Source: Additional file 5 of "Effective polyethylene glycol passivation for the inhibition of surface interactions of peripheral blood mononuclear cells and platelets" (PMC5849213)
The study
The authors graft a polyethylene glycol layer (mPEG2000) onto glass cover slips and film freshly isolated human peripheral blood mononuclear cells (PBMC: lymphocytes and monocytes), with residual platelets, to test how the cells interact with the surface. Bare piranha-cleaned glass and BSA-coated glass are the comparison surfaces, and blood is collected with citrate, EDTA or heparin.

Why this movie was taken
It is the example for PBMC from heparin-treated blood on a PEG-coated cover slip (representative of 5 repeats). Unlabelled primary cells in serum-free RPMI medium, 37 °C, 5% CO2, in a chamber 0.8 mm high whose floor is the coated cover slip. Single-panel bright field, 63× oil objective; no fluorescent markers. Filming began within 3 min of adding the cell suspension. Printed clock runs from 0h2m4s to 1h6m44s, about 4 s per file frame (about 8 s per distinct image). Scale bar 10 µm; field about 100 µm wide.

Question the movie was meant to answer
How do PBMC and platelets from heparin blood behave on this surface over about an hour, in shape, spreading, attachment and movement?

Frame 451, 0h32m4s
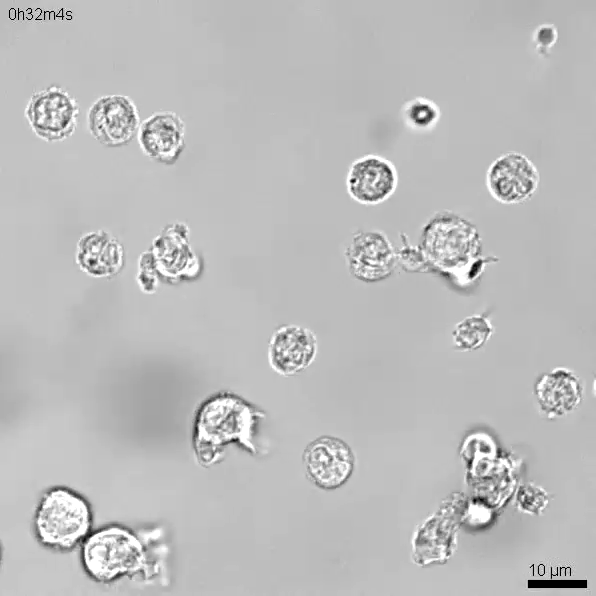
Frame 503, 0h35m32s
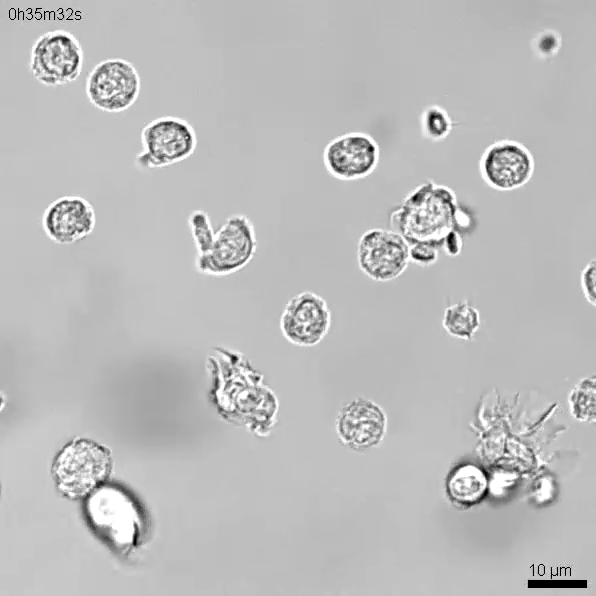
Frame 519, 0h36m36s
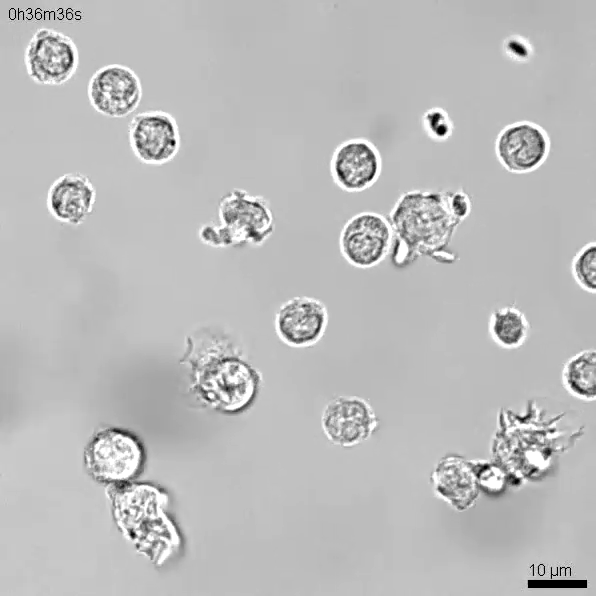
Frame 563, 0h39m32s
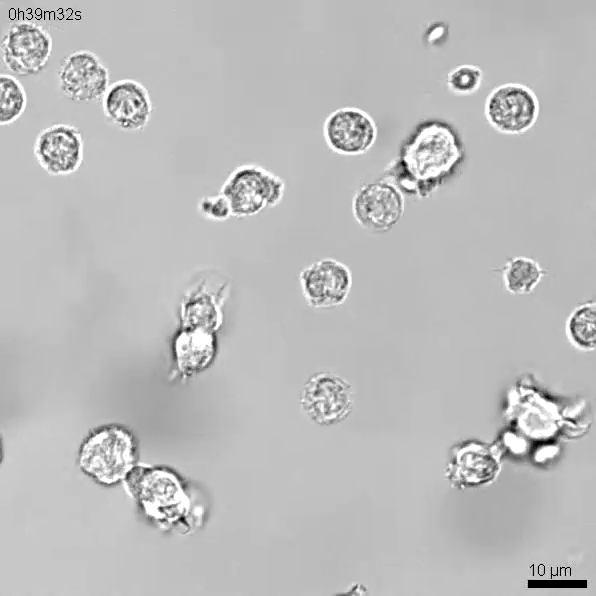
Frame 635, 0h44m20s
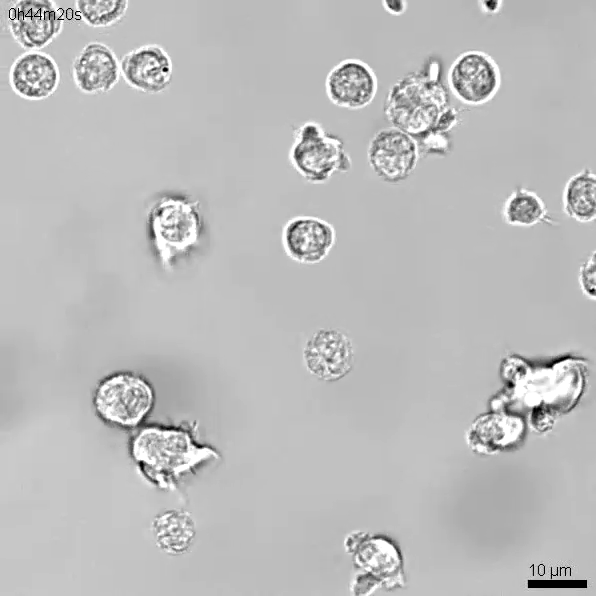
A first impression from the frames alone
A uropod-bearing cell makes persistent progress across the drift on a coating that gives no lasting grip. Seen: the cell moves mostly across the shared drift for about 25 min, about 46 µm relative to round cells by the earlier measurement, with its stalk usually behind and no flattening. Unattached round cells and platelets nearby provide a passive control. Established: T cells have been reported to swim by rearward cortical flow. Inference: this may be swimming, or crawling with very brief contacts, on an antifouling surface meant to keep cells passive. It is one well-followed cell.

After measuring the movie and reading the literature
One tailed blood cell crosses the flow
On a coating meant to stop gripping, 1 of 4 tailed white blood cells in this movie moved about 49 µm relative to its drifting round neighbours in 26 minutes, mostly away from its own tail; how it pushes itself was not tested.

First, what could not be tested. No floor-contact imaging, killed-cell control or inhibitor exists for this movie, so the means of propulsion is open, and the cell is lymphocyte-like by size only.

The observation itself holds. Round cells slide up the field at about 1.5 µm/min on the PEG coating. One of four stalked cells, A, moved 48.9 µm relative to the drift in 26 min (frames 389-777). It gained rightward on 13 of 13 neighbours and crossed past two of them, while cells within 30 µm drifted slightly left. No passive track slipped more than about 30 µm in 25 min, but a stitched ruffling-monocyte track reached 34-47 µm depending on drift model. Distance alone is therefore not unique; the crossing and the link to the tail carry the claim.

A moved away from its tail at about 1.8 µm/min, beyond shifted tail timing at every threshold tried. When the tail pointed right it made no rightward progress; when it swung left the run began. Tail-linked motion is supported in 2 of 4 stalked cells: A and, less cleanly, B, which also slides sideways. C and D do not support it. False tails, meaning attached platelets or ruffles, give no forward bias. Pooling every tailed object in the movie gives no effect, and the stalked grouping was made afterwards.

In the other PEG movies the direction leans the same way: 16 of 20 citrate and 8 of 11 EDTA track pieces, few individually significant. No second long tail-led run was established. Some EDTA cells and one mostly compact citrate cell left the drift with little or no tail link, which counts against the tail as the sole cue.

For 20 min A was carried downstream as fast as its neighbours, 1.44 against 1.54 µm/min. Inference: lasting grip is unlikely. Slippery gliding or brief contact is favoured over swimming, though neither was seen.

The passages read in the source paper ascribe motion on PEG to diffusion and drift, and Figs 6-8 do not show self-propulsion; Fig 7's radial displacement hides direction. The nearest opened paper, PMC3212573, reports swimming Dictyostelium at about 3 µm/min. Lymphocyte swimming is, from memory, also published but was not retrieved. What remains is a modest new case of a known kind: one well-measured human blood cell on PEG that is not passive.

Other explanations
Local cross-flow (about 3%): neighbours within 30 µm moved left, A right.
Diffusion or drift error (about 5%): A exceeds every passive track over 25 min under two models and the crossing needs no model. Against that, A was picked as the best mover and the linear model is noisy.
Passive tail as drag anchor: predicts lag along the drift, not seen; platelet-carrying cells show no forward bias.
Centroid shift from tail extension: body centre used; same code gives negative values for false tails.
Track swap: track continuous f235-803 and followed by eye.
Pull from the platelet-linked aggregate: no link seen, A passes beyond it; invisible tether not excluded.
Brief or slippery floor contact: not excluded, and my preferred mechanism.

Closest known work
Nearest opened: PMC3212573 (passages). Dictyostelium swim at about 3 µm/min with persistence about 1.3 min, and low-adhesion mutants glide at about 17 µm/min. Same: slow self-propulsion without firm adhesion. Different: amoeba, mechanism seen, contact state known. What is left as new: a human blood mononuclear cell on PEG, scored against passive neighbours in a shared drift. It cites Barry & Bretscher 2010, on swimming Dictyostelium and neutrophils (not opened).
Abstracts only: PMC3770602 (amoebae swim and crawl), PMC12148041 (fly fat body cells swim), PMC10427406 (macrophages cross PEG gaps after adhering to matrix), PMC10651737 (T cells move upstream on ICAM-1).
From memory, a lead only: T-lymphocyte swimming by molecular paddling (Aoun et al. 2020); several searches did not return it, so it is unchecked. If as remembered, even the lymphocyte case is known.

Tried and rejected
Measurements against the reading: pooled over all tailed objects in the main movie there is no bias (-0.09 ± 0.36, 3 of 10 positive; loose detector -0.03 ± 0.22, 7 of 16). Restricting to stalked cells was done after seeing the images. Cell C gave 0.10 and -0.40, D +0.50 (p 0.89), B's late piece 336 +0.24 (p 0.91). The one citrate track at the strict threshold was -0.18.
The fastest tailed EDTA cells (114: 23 µm in 7 min at 3.26 µm/min; 71; 180) left the drift without a significant tail link (-0.05, -1.46, +0.99).
Citrate track 48, a mostly compact cell (tail in 21% of frames), left the local drift by about 53 µm in 40 min (bias 0.41, p 0.020), but the drift reference there is poor: one large cell moved only 2.4 µm while small cells moved tens. It is unexplained and weakens tail-dependence.
Failed runs: checks returned little or nothing; a check's detector missed all tails by rejecting split ones; a check onward recovers A and B. No multiple-test correction was applied. The linear drift model extrapolates badly at edges.

